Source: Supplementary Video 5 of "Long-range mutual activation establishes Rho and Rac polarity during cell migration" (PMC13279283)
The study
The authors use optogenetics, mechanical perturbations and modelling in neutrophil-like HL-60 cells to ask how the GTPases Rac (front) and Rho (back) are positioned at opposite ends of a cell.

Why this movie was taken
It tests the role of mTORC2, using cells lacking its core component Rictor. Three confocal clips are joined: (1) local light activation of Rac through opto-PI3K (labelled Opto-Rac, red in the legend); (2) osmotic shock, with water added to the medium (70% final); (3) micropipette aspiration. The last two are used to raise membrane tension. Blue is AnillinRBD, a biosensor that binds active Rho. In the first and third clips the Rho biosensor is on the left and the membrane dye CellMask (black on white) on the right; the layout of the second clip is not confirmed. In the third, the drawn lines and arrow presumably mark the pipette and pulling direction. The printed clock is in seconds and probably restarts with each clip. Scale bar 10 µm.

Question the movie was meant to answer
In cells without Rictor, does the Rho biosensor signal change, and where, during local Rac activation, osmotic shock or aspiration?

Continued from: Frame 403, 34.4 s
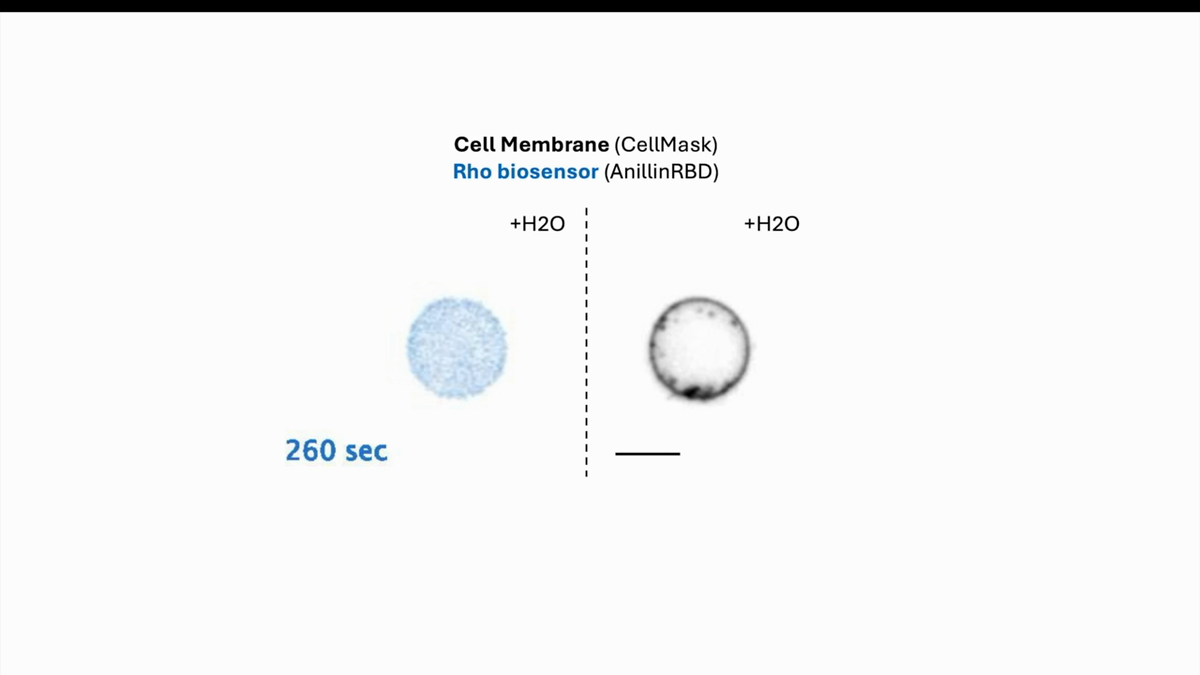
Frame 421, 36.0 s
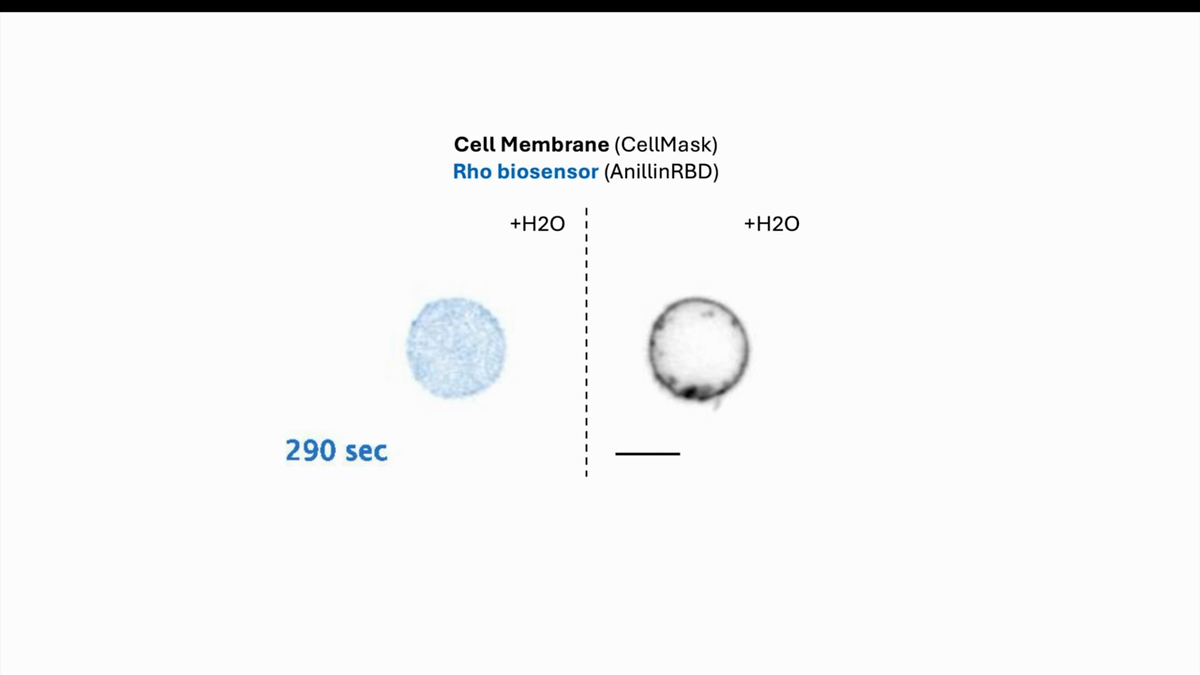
The Rictor-deficient cell stays swollen and round, about 16 µm across, and Rho remains nearly quiet at least 230 s after water was added. Its cross-section does not visibly shrink, so any ion export is too weak or too slow to restore volume on this timescale.

The one local change in the membrane lies beside the dense patch, where a CellMask-positive stub appears outside the cell around 280 s and is a thread about 2 µm long by 290 s. It may be a retraction fibre or a membrane tether drifting into the confocal plane, or membrane newly extruded from the patch. Either way, the patch probably includes external folds as well as any internalised dye, so some reserve still survives the swelling.

AnillinRBD does not gather at the thread or patch. Three edge specks on the opposite half reach about twice the interior at 280 s. The clearest keeps its place from 270 to 290 s, so it is probably a small real patch of active Rho or clustered sensor rather than noise. None spreads, and the edge as a whole stays near 1.3 times the interior. A strong, slow Rho response within this window is therefore unlikely, although tension remains unmeasured.

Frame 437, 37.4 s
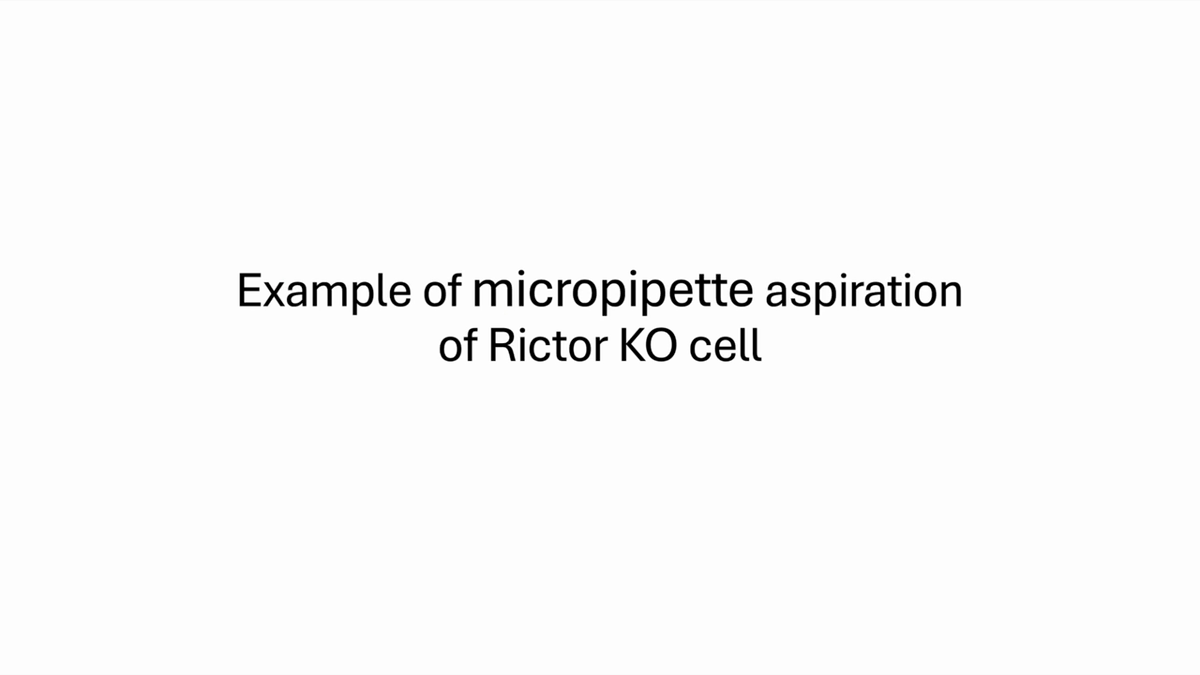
The osmotic test ends here with no cell in view, so there is no new response to report. At 290 s the swollen Rictor-deficient cell still held its AnillinRBD mostly in the cytoplasm, with only a faint bias toward the edge.

The next test in Rictor-deficient cells is micropipette aspiration. Suction draws membrane and the underlying cortex into the pipette, using up folds and probably raising tension, without the dilution that could have hidden a weak Rho rim during swelling. It also pulls from one side, as the Rac-driven protrusion did, but without needing PI3K or actin assembly to start the pull. In other cells, tension spreads poorly where the cytoskeleton drags on the membrane (PMC11580022), so position matters. AnillinRBD gathering at the cortex away from the pipette would reveal a long-range route to Rho that does not need mTORC2; enrichment only within the pulled tongue could reflect local cortical damage or bunched membrane. No enrichment would extend the missing response to a third perturbation.

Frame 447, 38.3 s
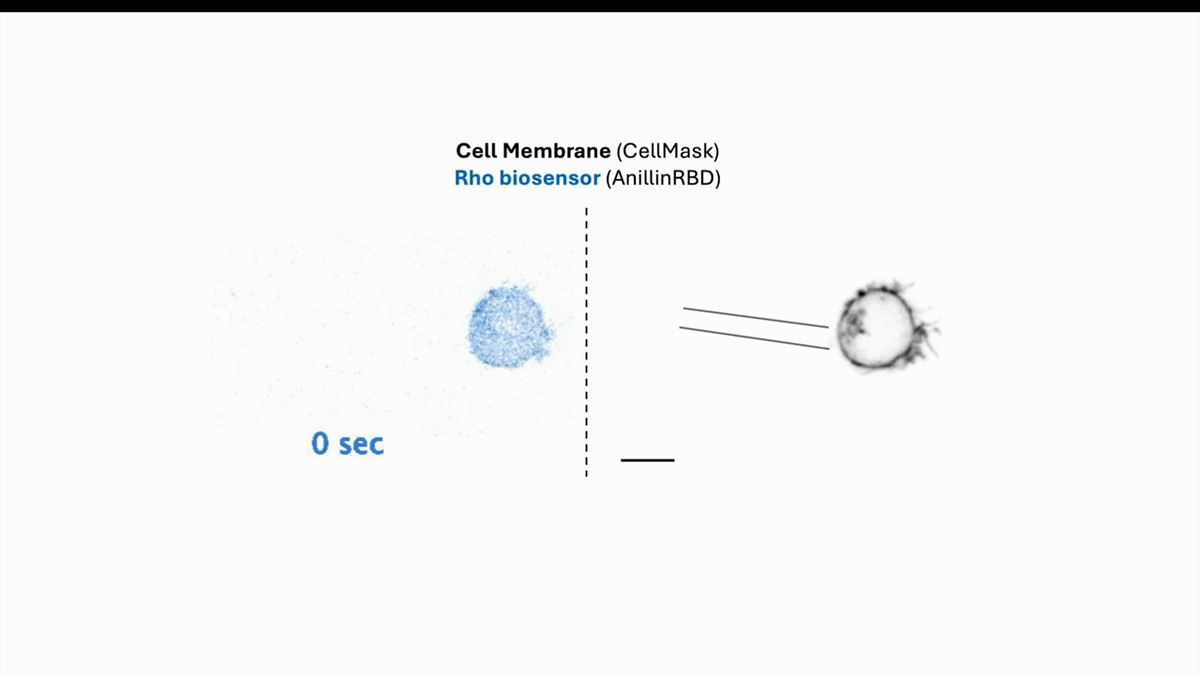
This third Rictor-deficient cell has not yet been pulled in: at 0 s no tongue enters the pipette, whose drawn mouth (about 4 µm wide) lies just beside the nearly round cell, about 15 µm across. Its membrane is plainly slack. CellMask marks spiky ruffles around much of the edge, with the largest tuft on the side away from the pipette, and a cluster of dye just inside the pipette-facing edge, probably endocytic vesicles or infolded membrane. Suction may therefore first draw on these folds, so a short tongue need not mean high tension.

AnillinRBD is mostly cytoplasmic, paler centrally where the nucleus may lie, and extends weakly into the far tuft. It is slightly denser along part of the pipette-facing edge, but patchy and without a clear rim. Because these asymmetries precede any visible aspiration, only new enrichment, especially on the smooth cortex away from the tuft, would count as a Rho response.

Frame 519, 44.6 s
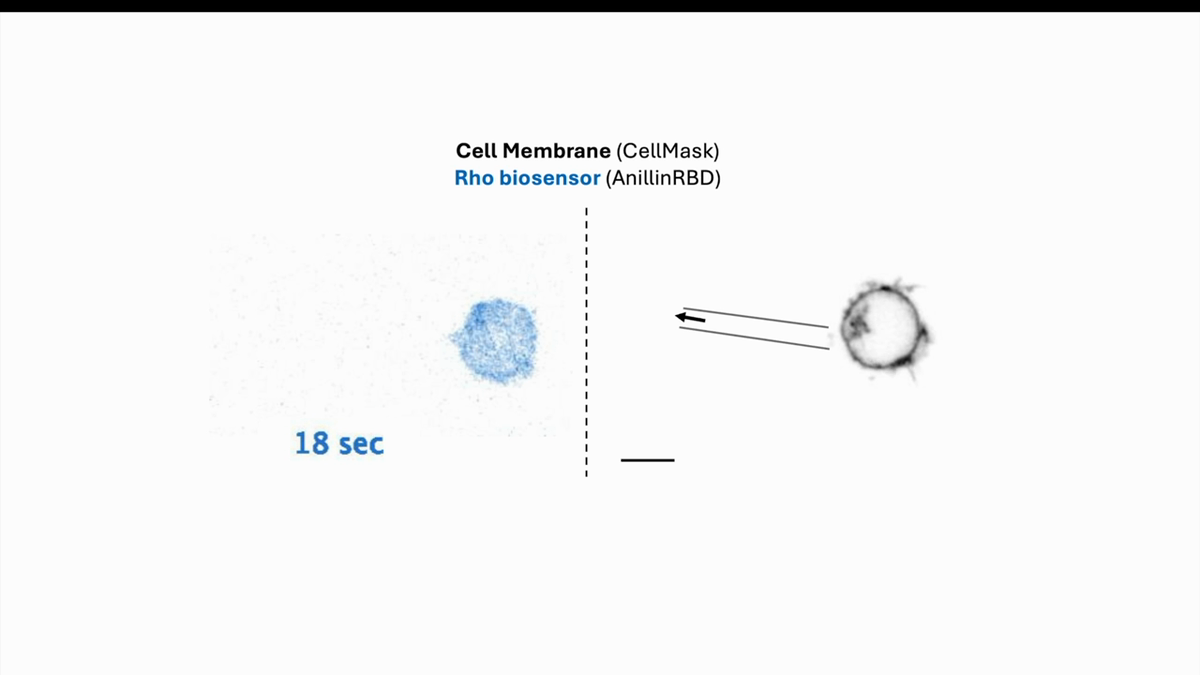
Suction begins only at the end of this interval, with the pulling arrow absent at 14 s and present at 18 s, so the earlier frames are a baseline and Rho has had almost no time to answer. At 18 s AnillinRBD shows the cell drawn about 2 µm toward the pipette with a small nub pointing at the mouth, the likely start of a tongue. CellMask does not show that displacement, only a faint smudge at the mouth already hinted at by 14 s. The two channels were probably captured at slightly different moments of a fast pull.

The spiky tuft on the far side shortens by 6 s, before suction, so this is ordinary ruffle turnover rather than membrane being pulled taut. Plenty of folds and the internal CellMask cluster remain, leaving slack to consume. AnillinRBD stays cytoplasmic, slightly denser and patchy along the pipette-facing edge as at the start, with no enrichment on the far cortex.

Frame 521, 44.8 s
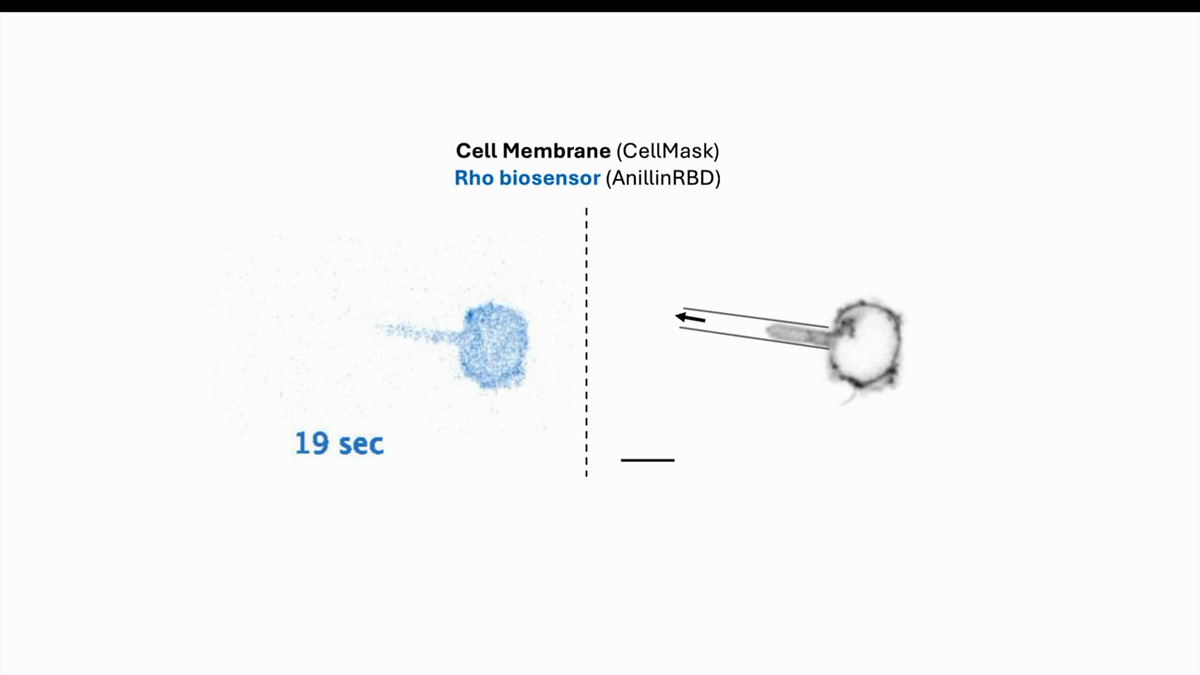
Suction now drives a passive, fluid-like flow of the Rictor-deficient cell into the pipette: within about a second, CellMask outlines a tongue roughly 12 µm long, far too fast for actin-driven growth. AnillinRBD enters with it, so cytoplasm is flowing in rather than a bare membrane tether being pulled. The tongue reaches about 15 µm in the sensor channel, which supports the channels being captured moments apart.

The body is pressed against the mouth and flattens along the pulling axis, while the internal CellMask cluster shifts toward the tongue's base, probably carried by the inflow. The far tuft flattens, which fits folds being drawn on, but ruffles at the body's corners and a thread beside it show that slack remains. Tension is probably rising, most steeply near the mouth.

AnillinRBD is fainter in the narrow tongue than in the body and shows no clear new rim at the far cortex. One second is too short to judge Rho.

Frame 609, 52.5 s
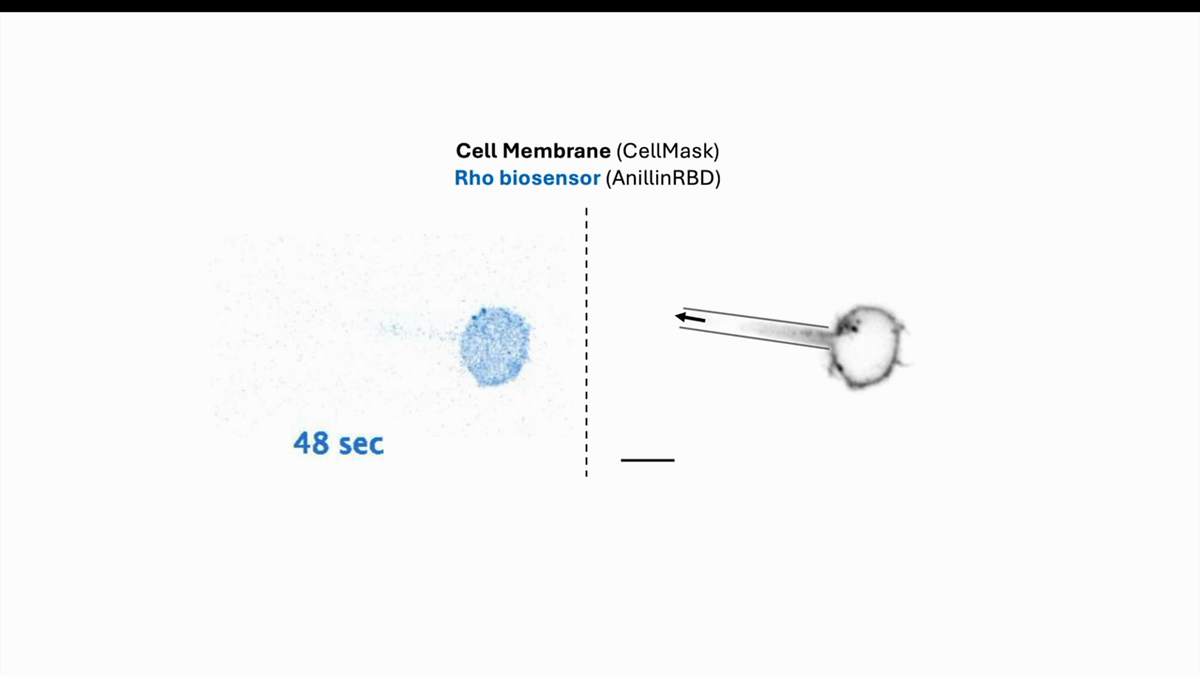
Aspiration has now held this Rictor-deficient cell under load for about 30 s, and Rho still makes no organised response. The inflow is mostly over by 21 s, when the CellMask tongue reaches roughly 23 µm. From 28 s its far part fades, while dense membrane stays near the mouth. The tongue may be thinning or tilting out of the confocal plane, and the body's membrane also dims by about a sixth, so the fading cannot be read as active retraction. The body regains a rounder outline but loses about 15% of its cross-section, so it is probably still being drawn in slowly or shifting in focus, rather than regaining volume from the tongue.

The membrane edge loses many ruffles, consistent with folds being drawn on, but spikes persist on the far side, so slack is not exhausted and tension there may have risen only modestly. AnillinRBD stays mostly cytoplasmic, with no far-side rim. A bright spot beside the tongue's base, close to the internal CellMask cluster, is already strong at 19 s, about three times the cytoplasm, and persists; a second one stands beside it by 36 s. On the far flank a short streak brightens around 40 s and fades. These may be local Rho activity or sensor on bunched membrane. In the companion movie an aspirated Rictor-containing cell forms a broad far-side crescent within about 20 s of suction, so here the missing response extends to a pull that needs neither PI3K nor dilution.

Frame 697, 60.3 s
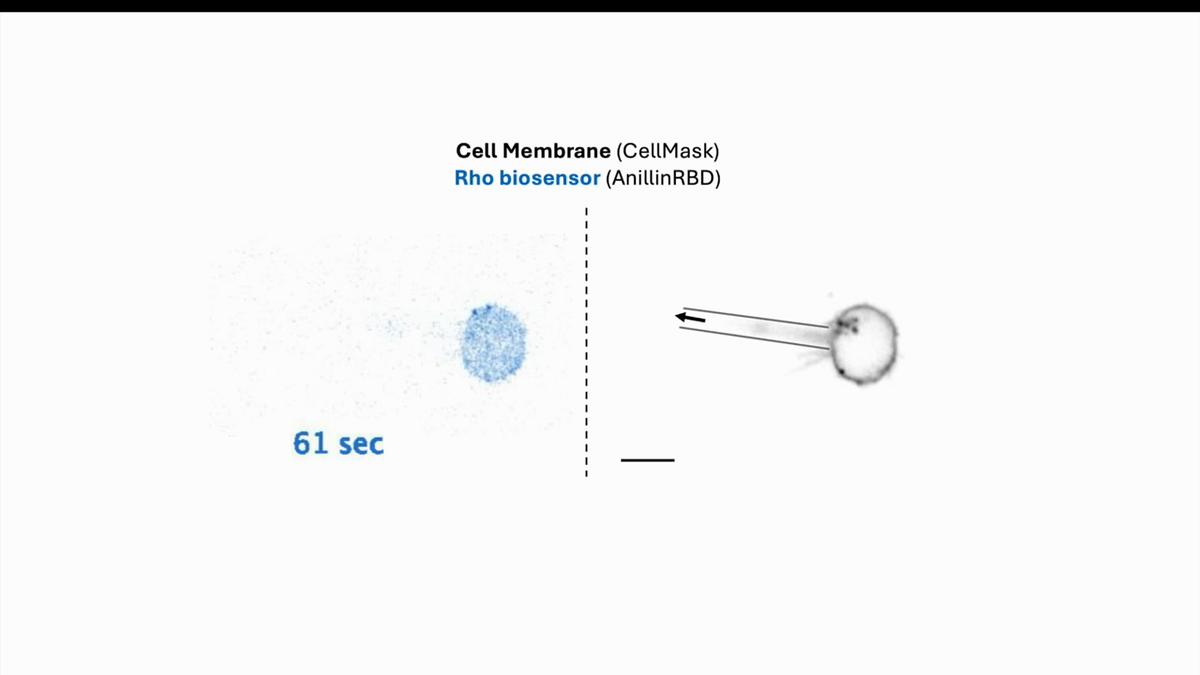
Sustained suction has now smoothed much of the far side of this Rictor-deficient cell, so the remote cortex is being tested more fairly, and Rho answers there only in small spots. A long CellMask spike opposite the pipette is still present when the clock reaches 61 s; afterwards the spikes shrink to short stubs, consistent with their folds being drawn on and tension rising, although ruffle turnover could also remove them. The printed clock stays at 61 s while the cell keeps changing, so the last part cannot be timed exactly.

The tongue shows a blunt end about 15 µm inside the pipette at 53 s, then weakens in both channels. It may be thinning or leaving the confocal plane, and the body's membrane dims too, so bleaching contributes. Fine membrane threads appear outside the pipette beside its mouth, perhaps tethers or retraction fibres, so some membrane reserve remains.

AnillinRBD stays mostly cytoplasmic. The spots beside the tongue's base persist. On the flank away from the pipette, one to three spots of about twice the cytoplasm come and go from about 51 s until well after the clock stops, where CellMask shows no matching tuft, and have faded by the end. They could be brief local Rho activity that does not need mTORC2. They cover a small part of the far cortex and never join into a rim, supporting a need for mTORC2 in the organised response, though tension remains unmeasured.

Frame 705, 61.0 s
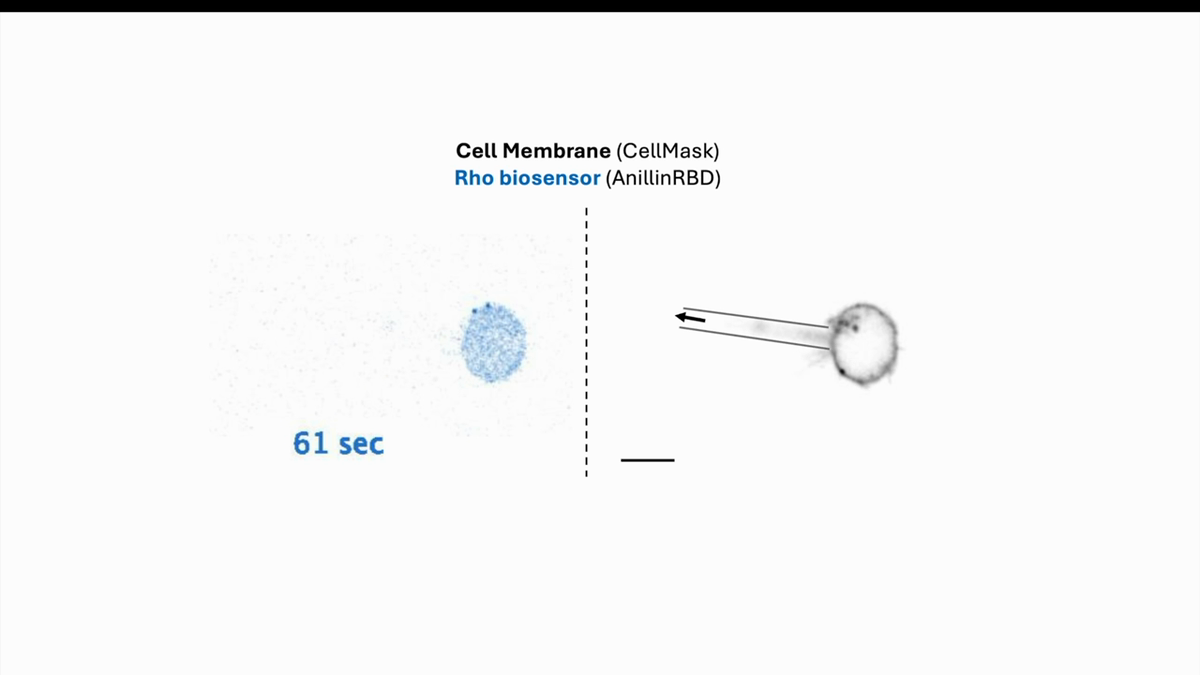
The Rictor-deficient cell stays held at the pipette, and Rho still forms no organised response as the movie ends. CellMask shows almost no change in the body or the faint tongue, so the cell is close to balance with suction over these last moments. A few short spikes remain on the far side, so ruffle turnover probably continues and some slack remains.

AnillinRBD stays cytoplasmic, with two small spots near the tongue's base, no far-side rim and no far-flank spots any more. A dense CellMask spot on the other side of the mouth has no clear matching sensor, so bunched membrane alone does not explain the spots; small local Rho patches or sensor clusters remain possible.

Across all three perturbations, Rho never spreads into a crescent or strong rim, as expected if mTORC2 links tension to Rho. Companion movies of Rictor-containing cells do show such crescents and rims under the same three perturbations. With one Rictor-deficient cell per test and tension unmeasured, the movie supports that link without proving it.

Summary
In migrating neutrophils, Rac-driven actin pushes the front out and Rho-driven myosin contracts the back. Membrane tension acting through mTORC2 is a candidate link between them. Three Rictor-deficient HL-60 cells were tested; times are each clip's clock. In the first, light-recruited PI3K (target shown from 50 to 160 s) produced no clear protrusion by 110 s, then a ruffled front from 150 s that kept growing to 190–200 s after the target had gone, and collapsed by 220 s. AnillinRBD stayed mostly cytoplasmic, apart from small spots and a transient build-up in the collapsing front. In the second, water was added between 50 and 60 s. The cell swelled from about 13 to 16 µm, lost most of its folds and stayed round to 290 s, while AnillinRBD became paler, lost its obvious spots and gained only a faint edge bias. In the third, suction began by 18 s and drew in a tongue about 23 µm long by 21 s. The cell was then held past 61 s, with persistent AnillinRBD spots near the tongue's base and transient ones on the far flank.

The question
No broad or organised Rho response appears in any test. AnillinRBD forms no crescent opposite the Rac-driven front (clip 1, 150–200 s), no strong rim during swelling (clip 2, edge about 1.3 times the interior, from 1.1) and no crescent opposite the pipette (clip 3, 18–61 s). It changes only locally: small spots come and go, and the collapsing front brightens from 210 s. In the companion movies of Rictor-containing cells, the rear brightens clearly in seven of eight light-activated cells, the edge reaches about 1.6–3.2 times the interior in eight of eight swollen cells, and one aspirated cell forms a far-side crescent within about 20 s. The contrast supports a need for mTORC2. In earlier work Rictor knockdown raised rather than lowered membrane tension (PMC4900667), so low tension is not the obvious explanation. Limits remain: one Rictor-deficient cell per test, tension unmeasured here, and some folds persisting.

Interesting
First, AnillinRBD brightens in the collapsing front from 210 s, falls by 260 s and partly returns by 290 s while the membrane there thins. At least four of eight Rictor-containing cells also form a cap at the old front after the light ends. Rho may rebound locally when Rac's antagonism lifts, without needing mTORC2. Confidence is moderate, since stacked membrane also concentrates sensor. Test: normalise to a membrane-bound control protein, use a binding-dead sensor, and inhibit Rho while switching off the light.

Second, some AnillinRBD spots lack a matching CellMask knob (clip 1, 250–290 s; clip 3 far flank, from about 51 s), and some dense CellMask lacks spots (clip 2, 0 s; clip 3, end). Small Rho patches may survive without Rictor even though a Rho back does not form. Confidence is moderate that folding alone is insufficient, low that the spots are active Rho. Test: the binding-dead sensor, with myosin co-imaging.

Third, the front grows for 30–40 s after the light target goes. Rac feedback may persist, perhaps more so because mTORC2 normally restrains actin assembly. Confidence is low from one cell. Test: follow a Rac biosensor after the light is switched off in control and Rictor-deficient cells.

